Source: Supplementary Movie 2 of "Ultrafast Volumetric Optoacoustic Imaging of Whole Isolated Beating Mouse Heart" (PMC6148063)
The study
The authors built a volumetric optoacoustic tomography system to image whole mouse hearts (CD1 strain) removed from the body and kept alive by Langendorff perfusion, with warm oxygenated Tyrode's solution pumped backwards through the aorta. Short 800 nm laser pulses enter from below, and a spherical ultrasound array records the sound waves produced by absorbed light.

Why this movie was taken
It shows the whole heart over time as a maximum intensity projection of the 3D data. No dye or genetic label is used; contrast comes from myoglobin and residual haemoglobin. Brightness, shown dark red to pale yellow, mainly follows how much light reaches the heart surface. Black suture thread at the cannula also absorbs strongly. The heart hangs from above. There is one panel with a drawn bounding box; its orientation differs between the first and last frames, so the viewpoint seems to rotate. The clock runs from 0 to 0.98 s over 50 frames (about 20 ms each); the supplement says 100 ms and the methods 10 ms per volume. Scale bar 5 mm.

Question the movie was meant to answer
What can be seen of the whole heart's shape and movement over time with this method?

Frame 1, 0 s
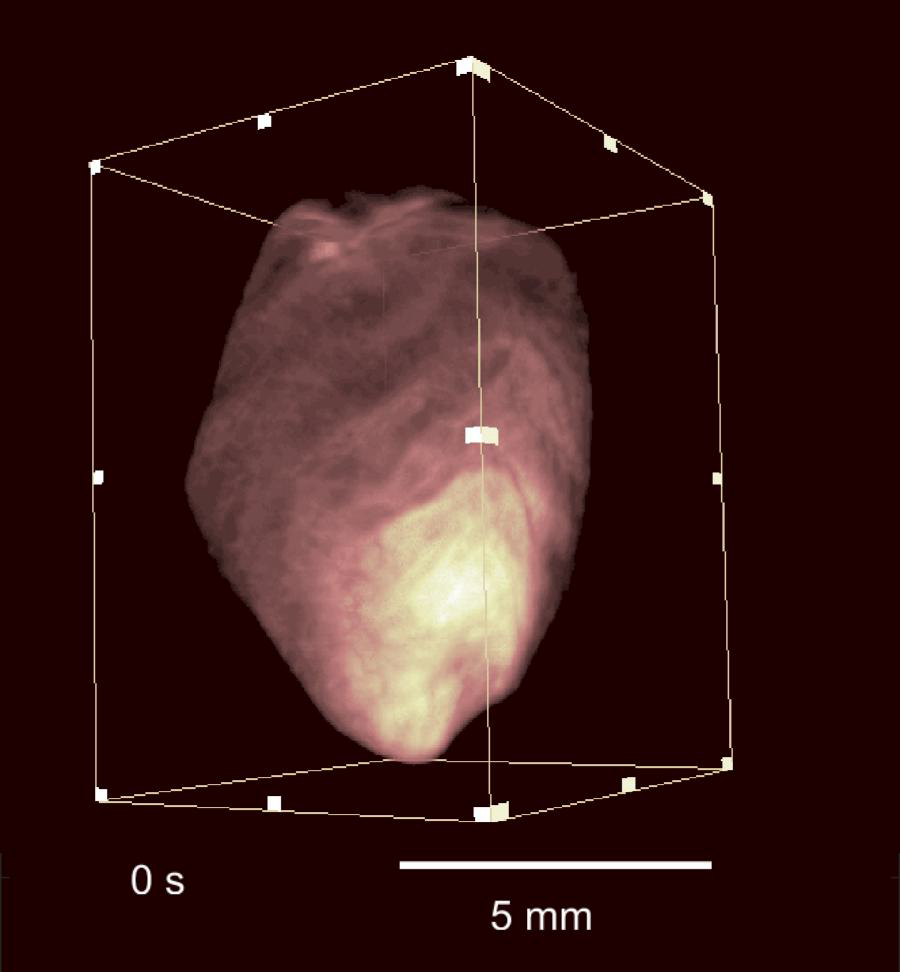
This is a whole mouse heart, cut off from nerves and circulation but kept alive through its own coronary arteries. Tyrode's solution pumped backwards into the aorta normally holds the aortic valve shut and enters the coronaries, feeding the muscle while the left ventricle pumps little or nothing. The sinoatrial node can still pace such a heart: excitation crosses the atria, pauses at the atrioventricular node, then spreads through the Purkinje system, and calcium release makes the ventricular myocytes shorten. Because those myocytes wrap the wall in helical layers, contraction normally narrows, shortens and twists the ventricles. In one study isolated mouse hearts averaged 267 beats per minute, about 4.5 per second, with wide spread between hearts (PMC10663365), so the movie tests whether such motion can be followed in three dimensions.

Here the heart hangs by its base, tapering to a rounded apex, roughly 9 mm long and 6.5 mm wide. Myoglobin and leftover haemoglobin outline the ventricular wall; the apical side is brightest mainly because it receives most light, not because it is more active. Oblique bands across the mid-wall may reflect muscle bundles or coronary vessels, and the indentation beside the apex may mark the boundary between ventricles. The small bright spot at the base could be suture. One frame cannot separate systole from diastole, or show that the heart is beating.

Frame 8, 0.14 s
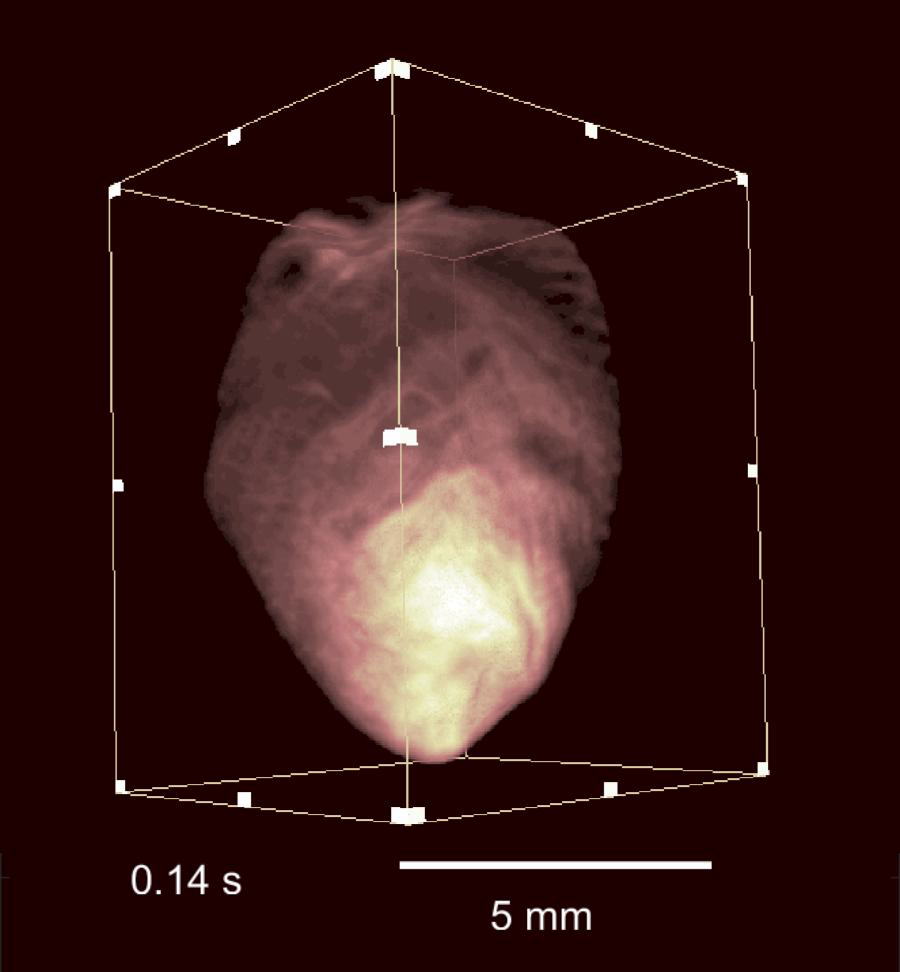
The ventricles show no contraction of the whole heart over this interval, but the apical wall starts to change locally. The heart stays about 9.2 mm from base to apex, the apex holds its level, and the outline widens only slightly, from about 6.5 to 6.7 mm, as the view turns steadily. By 0.12 to 0.14 s a dark furrow sharpens along the flank of the bright apical wall, beside a bright ridge. It could be fixed relief seen from a new side, or the start of muscle bundles moving apart. A beat in a heart this thick-walled can deform the wall without moving much of the outline, especially with little fluid to eject, so a steady silhouette does not mean a resting heart. At about 4.5 beats per second, 0.14 s would be less than one cycle, too short to judge rhythm.

The turning view exposes a dark, round opening near the base, possibly a vessel mouth or a gap beside an atrium. The notch beside the apex flattens in profile, which fits a shallow surface furrow but does not prove a ventricular boundary. Gaps along the dim basal shoulder change from one frame to the next, so they reflect weak signal rather than muscle loss.

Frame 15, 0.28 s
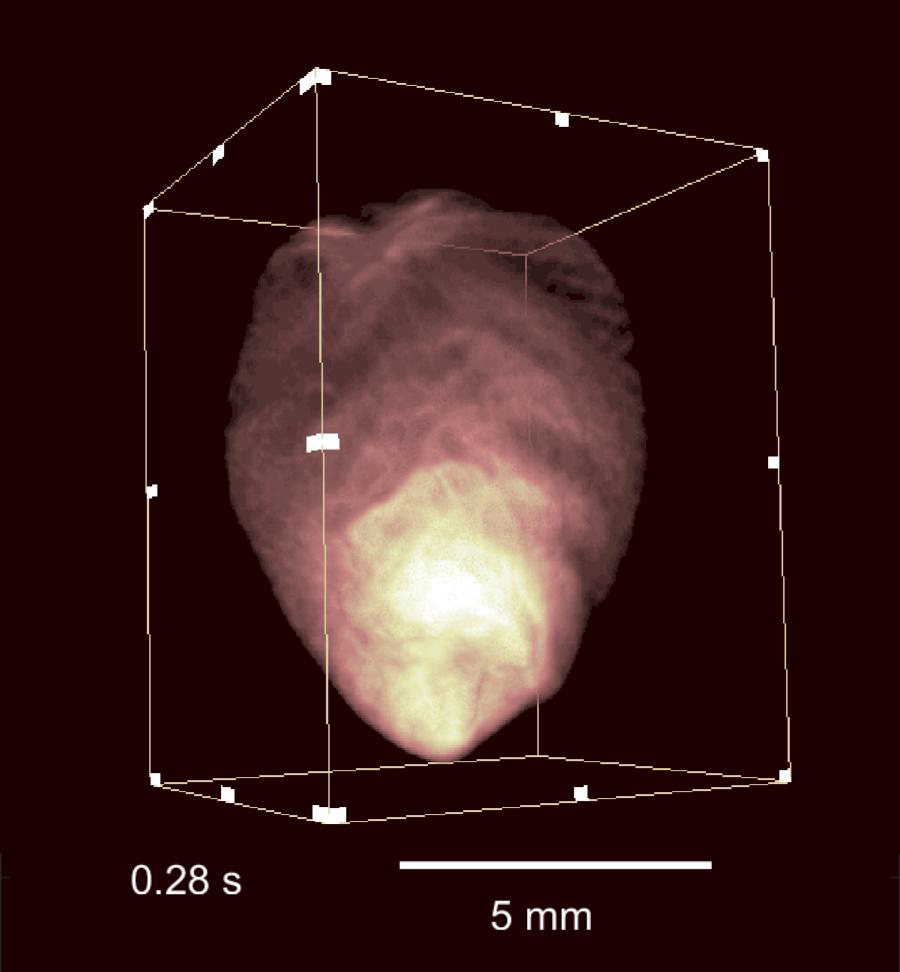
The apical ventricular wall opens and closes once, the first sign that this muscle may be moving. The furrow on its flank widens into two dark gaps in line beside a bright ridge, is clearest at 0.20 to 0.22 s, and has nearly gone by 0.28 s, when the ridge merges back into the bright wall. The view turns only a few degrees between the open and closed states, so a moving wall is a better explanation than a turning one, although one opening could still be a lucky line of sight. The whole heart hardly follows: it stays about 9.2 mm long and 6.7 to 6.8 mm wide, with the apex level. That fits bundles shifting within a wall that surrounds little ejected fluid. Myoglobin signal reports neither calcium nor excitation, so this single movement does not say whether the muscle is shortening or relaxing.

The indentation beside the apex becomes distinct again, probably part of the same local change or of the turning relief. The dark basal opening fades toward the end, but stronger absorbers along the new line of sight could cover it, so this does not show a vessel or valve closing.

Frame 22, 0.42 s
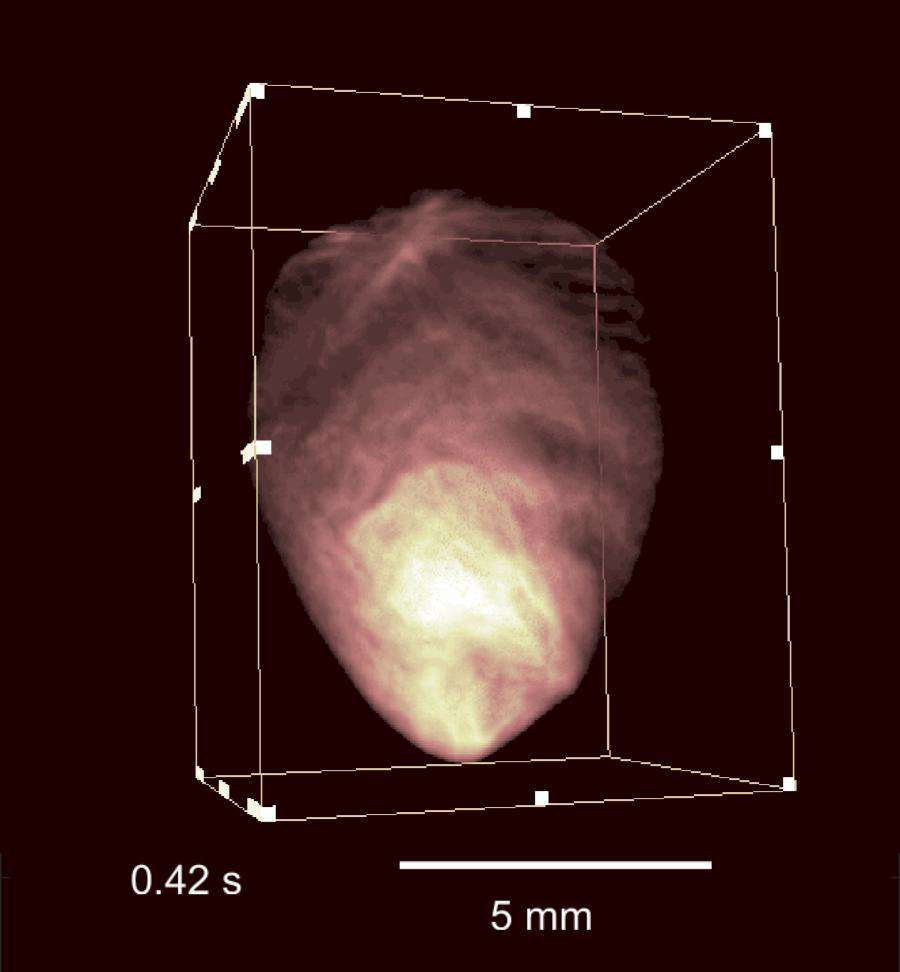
The apical wall rests in its closed state for most of this interval. The two gaps seen at 0.20 to 0.22 s are absent from about 0.30 to 0.36 s, and only a thin dark line returns beside the oblique ridge by 0.42 s. The heart as a whole keeps about 9.2 mm from base to apex and 6.7 to 6.8 mm in width, with the apex at the same level. The way the gaps came and went bears on timing. They opened and closed smoothly over several successive frames, as expected if volumes are 10 to 20 ms apart; at 100 ms apart neighbouring frames should fall on scattered phases of an isolated mouse heart's usual beat. The change also argues against a single replayed cardiac phase. Whether the closed state is systole or diastole is not shown.

The oblique ridge on the apical flank is probably a muscle fold or coronary course beside a depression; lower signal there does not show ischaemia. The basal shoulder's gaps look wide at 0.42 s but narrower in the frames on either side, so they follow fluctuating weak signal, not tissue tearing.

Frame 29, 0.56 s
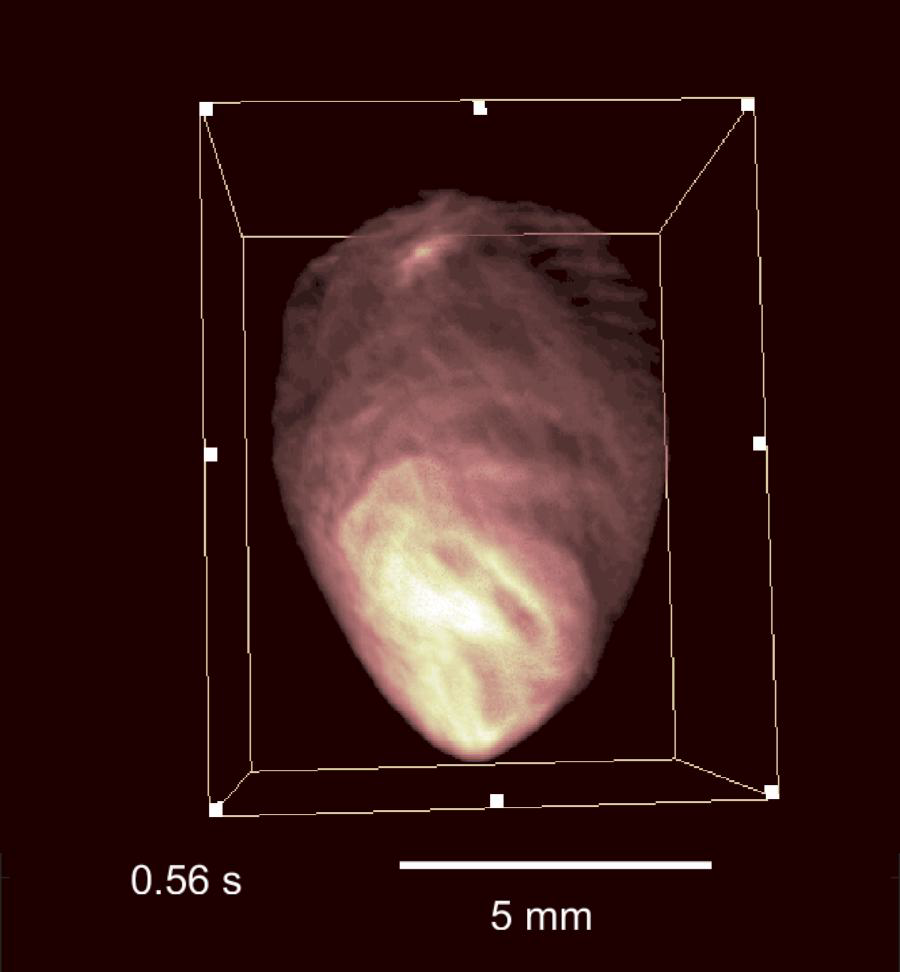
The apical wall opens for a second time, so the heart is beating. The two dark gaps return between the oblique ridge and the main bright wall, faint at 0.48 s, clear by 0.52 s and widest near 0.56 s, when they form a trough roughly 2 mm long. The same pair was last open at 0.20 to 0.22 s, on the same patch of wall, which the turning view has since carried across the front of the heart. One cycle therefore takes about 0.35 s, near 170 beats per minute if the clock is right: slow, but within the spread of isolated mouse hearts, where one study found 267 with a standard deviation of 67 (PMC10663365). Fixed-view cross-sections from the same study cycle with nearly the same period, which turning cannot explain.

The motion stays local. The heart keeps about 9.2 mm from base to apex, and its width falls gradually from about 6.7 to 6.4 mm as the view turns, which fits a heart that is not round in cross-section. A dark gap in this projection means little strong signal anywhere behind it, so the trough is probably a thin or recessed strip between muscle bundles, or part of a chamber holding clear Tyrode's solution.

At the base, the bright streak shortens to a compact spot, as a suture or other elongated absorber would when seen nearer end-on.

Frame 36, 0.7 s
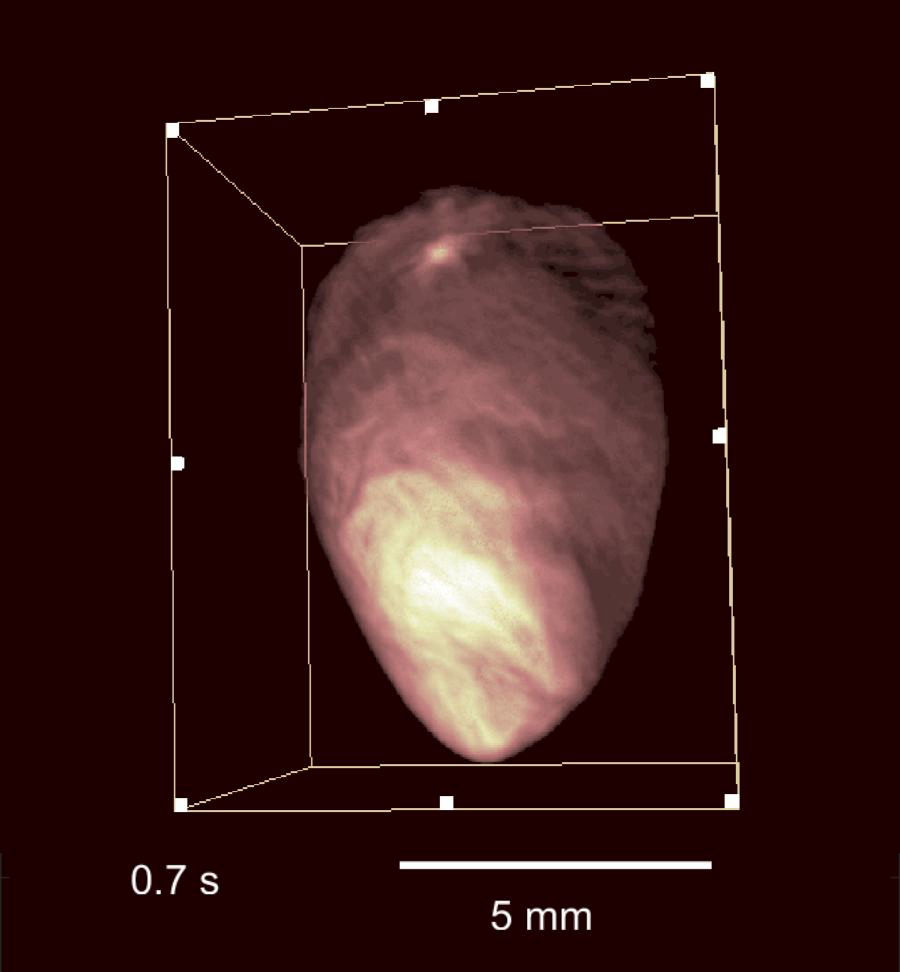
The apical wall closes again, completing its second open phase. The two dark gaps narrow from 0.60 s and are gone by about 0.64 s, roughly 0.08 s after they were widest, much as fast as the first closure. The bundles on either side come back together, and the apical wall brightens again as strongly absorbing muscle fills the trough. A repeat of the same change, with the same pace, from a different viewpoint argues that muscle is moving and not that absorbers merely line up along the view. It could be the wall thickening in systole, or bundles returning as contraction ends; the projection does not report force or pressure, so I cannot say which.

The outline does not pulse with it. The heart stays about 9.2 to 9.3 mm from base to apex, with the apex level, and its width falls in small steps from about 6.4 to 6.0 mm as the view turns. That steady fall matches an oval cross-section better than a slow contracture. In mouse hearts generally, the right ventricle wraps one side of the left and makes the pair broader one way than the other, so we are probably approaching the narrower side.

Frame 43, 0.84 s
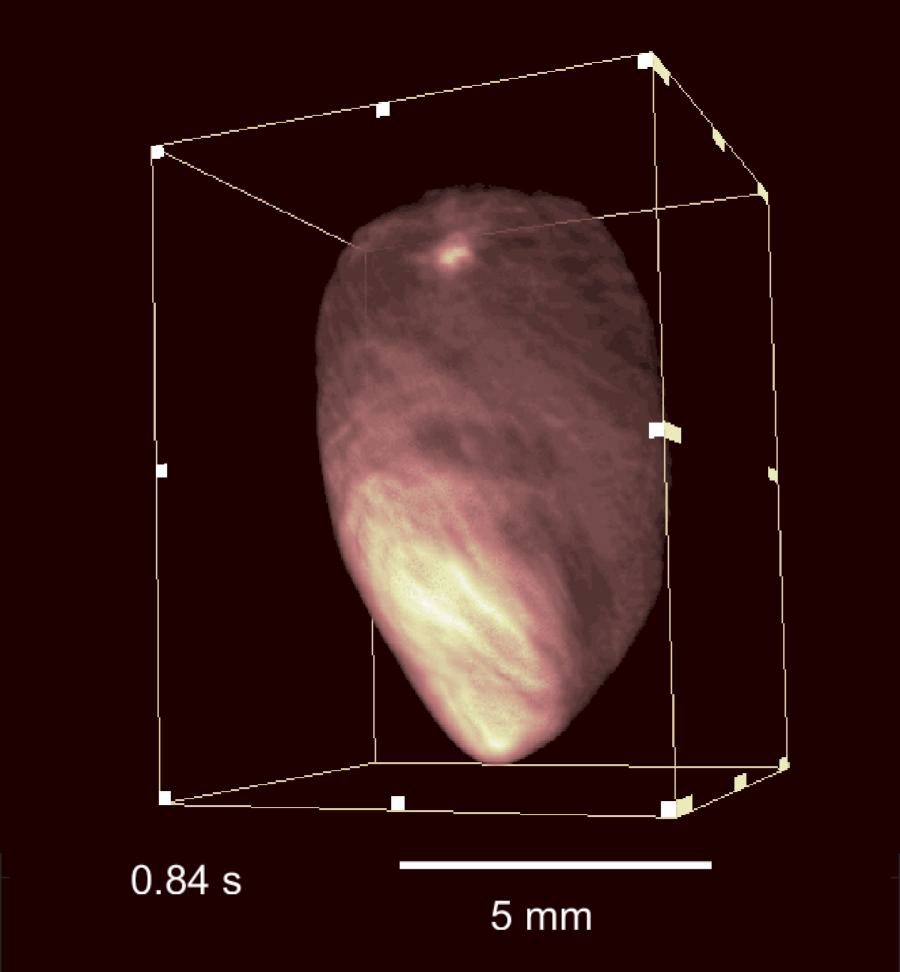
The apical wall passes through its closed state and begins to open a third time. Its two gaps stay shut at 0.70 s, only faint slits show from about 0.76 to 0.82 s, and darker lines begin to spread between the streaks at 0.84 s, close to where the 0.35 s rhythm would place the next opening. The heart still stays about 9.2 to 9.3 mm from base to apex with the apex level, while its width slips from about 6.0 to 5.6 mm as the view turns. That gradual fall, without a pulse, is expected as an oval heart nears its narrow side.

The bright apical wall narrows and resolves into oblique streaks running toward the apex. These are probably bundles of myocytes in the helical outer wall: Tyrode's has washed out most blood, so myoglobin-rich muscle is likelier than filled coronaries, though trapped red cells could also make streaks. Single myocytes are too fine to show here. The dark lines opening between them would then be strips where bundles separate or thin during the beat.

A dim oval patch emerges above this wall, probably thinner or poorly lit muscle or part of a cavity. The basal shoulder's gaps widen briefly at 0.74 s and then fill in, again a sign of fluctuating weak signal, not tissue loss.

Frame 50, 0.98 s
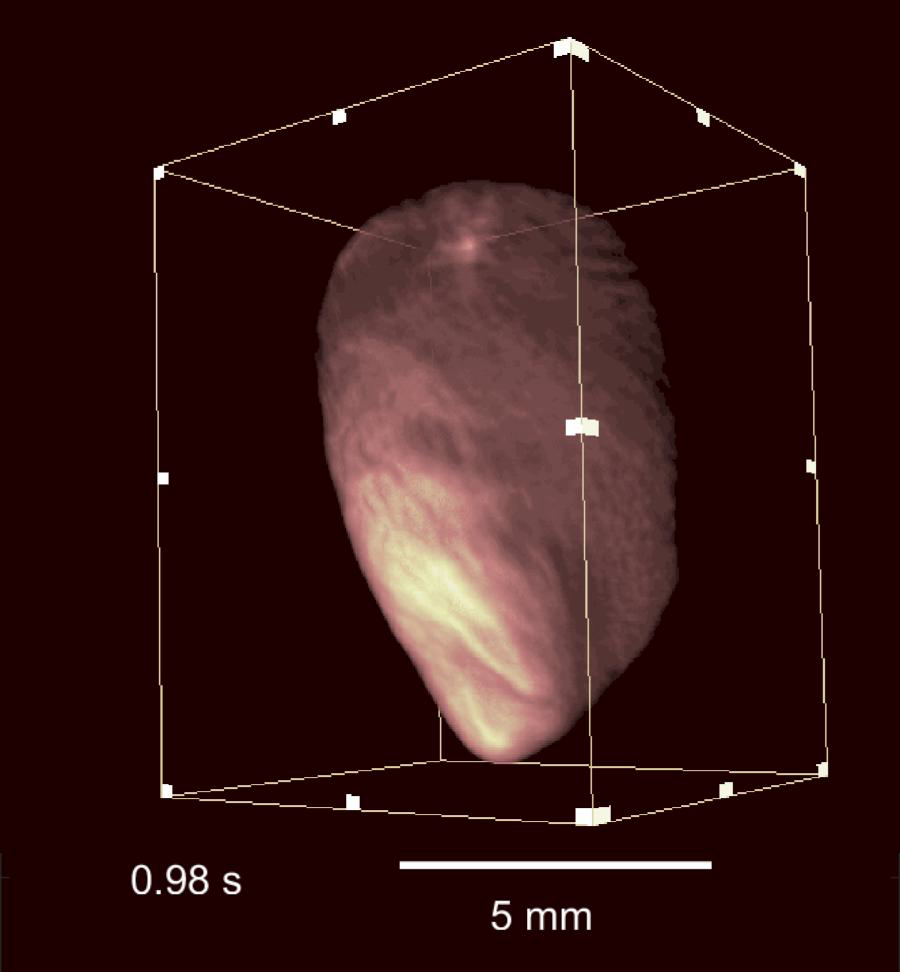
The apical wall opens and closes for a third time. The two dark slits spread between the oblique streaks, are widest at about 0.90 to 0.92 s and have narrowed by 0.96 s. They lie in line beside a bright ridge, like the pair seen at 0.20 to 0.22 and 0.56 s, so they are most likely the same strip of wall carried round by the turning view. Two intervals of about 0.35 s make a regular rhythm near 170 beats per minute on this clock. The muscle bundles therefore shift reversibly with each beat, although which half is systole stays unsettled.

The outline again barely takes part: the heart is about 9.3 mm from base to apex, with the apex level, and its width levels off near 5.6 to 5.8 mm as a dim flank turns into view. This supports an oval cross-section over contracture. As the slits close, a hollow remains nearer the apex, perhaps another low-signal furrow between bundles.

The basal spot dims in the last two frames, but its brightness has varied between frames before, so this need not be biological. Overall, this movie reveals ventricular shape and wall texture, and a local mechanical rhythm in the apical wall, but little pumping of the whole outline.

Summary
A Langendorff-perfused mouse heart lives on Tyrode's solution driven backwards from the aorta into its coronaries. Its helically arranged myocytes normally narrow, shorten and twist the ventricles with each beat. Here the heart beats, but the movement shows in the apical wall, not in the outline. Two dark gaps beside a bright ridge open and close three times, widest near 0.20 to 0.22, 0.56 and 0.90 to 0.92 s, and are nearly or fully shut at about 0.30, 0.64 and 0.96 s. The cycle of about 0.35 s gives roughly 170 beats per minute on the movie's clock, slower than the 267 ± 67 of one isolated mouse heart study (PMC10663365). Meanwhile the ventricles stay about 9.2 to 9.3 mm from base to apex with the apex level. Their apparent width rises from 6.5 to about 6.8 mm, falls to about 5.6 mm by 0.84 s and ends at 5.6 to 5.8 mm. This tracks a roughly quarter turn of the view, so it fits an oval cross-section better than contraction.

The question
The movie answers this partly. Shape is clear: the whole heart appears in three dimensions at millimetre scale, with its tapered apex, broader base, surface relief and oblique wall texture. The base is less certain, since weak, fluctuating signal there leaves gaps and I cannot identify atria or valves.

Movement is answered for rhythm and only weakly for mechanics. The opening and closing repeats on the same patch of wall at three viewing angles, and fixed-view cross-sections from the same study repeat every 0.33 to 0.34 s, closely in step if their clocks match. That makes rotation, arrest or a single replayed phase unlikely. The smooth change between frames favours 10 ms volumes, with every second one shown, over 100 ms. The turning view still hides small changes of size or twist, and two complete intervals cannot show how regular the rhythm is. The bright apex follows light delivery, so it does not show local activity.

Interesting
First, the rhythm appears as a strip of wall opening, not as a shrinking heart. It could be a recess between muscle bundles or part of a chamber; my confidence that it moves is high, but low about what it is. Sections through the original volumes along this strip, and an absorbing dye placed in each chamber, would separate these.

Second, I cannot say whether open means systole or diastole. In the fixed cross-sections one stretch of bright wall is thickest near 0.31 and 0.65 s, when the gaps are shut, which suggests shut is systole; but a chamber in that same plane looks smallest near 0.20 and 0.54 s, when they are open, and muscle sliding through a fixed plane could cause either. Ventricular pressure and ECG recorded with the volumes would settle it.

Third, oblique streaks run toward the apex at 0.84 to 0.98 s. They could be outer myocyte bundles of the helical wall; I am moderately confident, though blood-filled coronaries could look similar. Diffusion tensor MRI or serial histology of the same heart, plus imaging at several wavelengths to detect trapped haemoglobin, would test this.

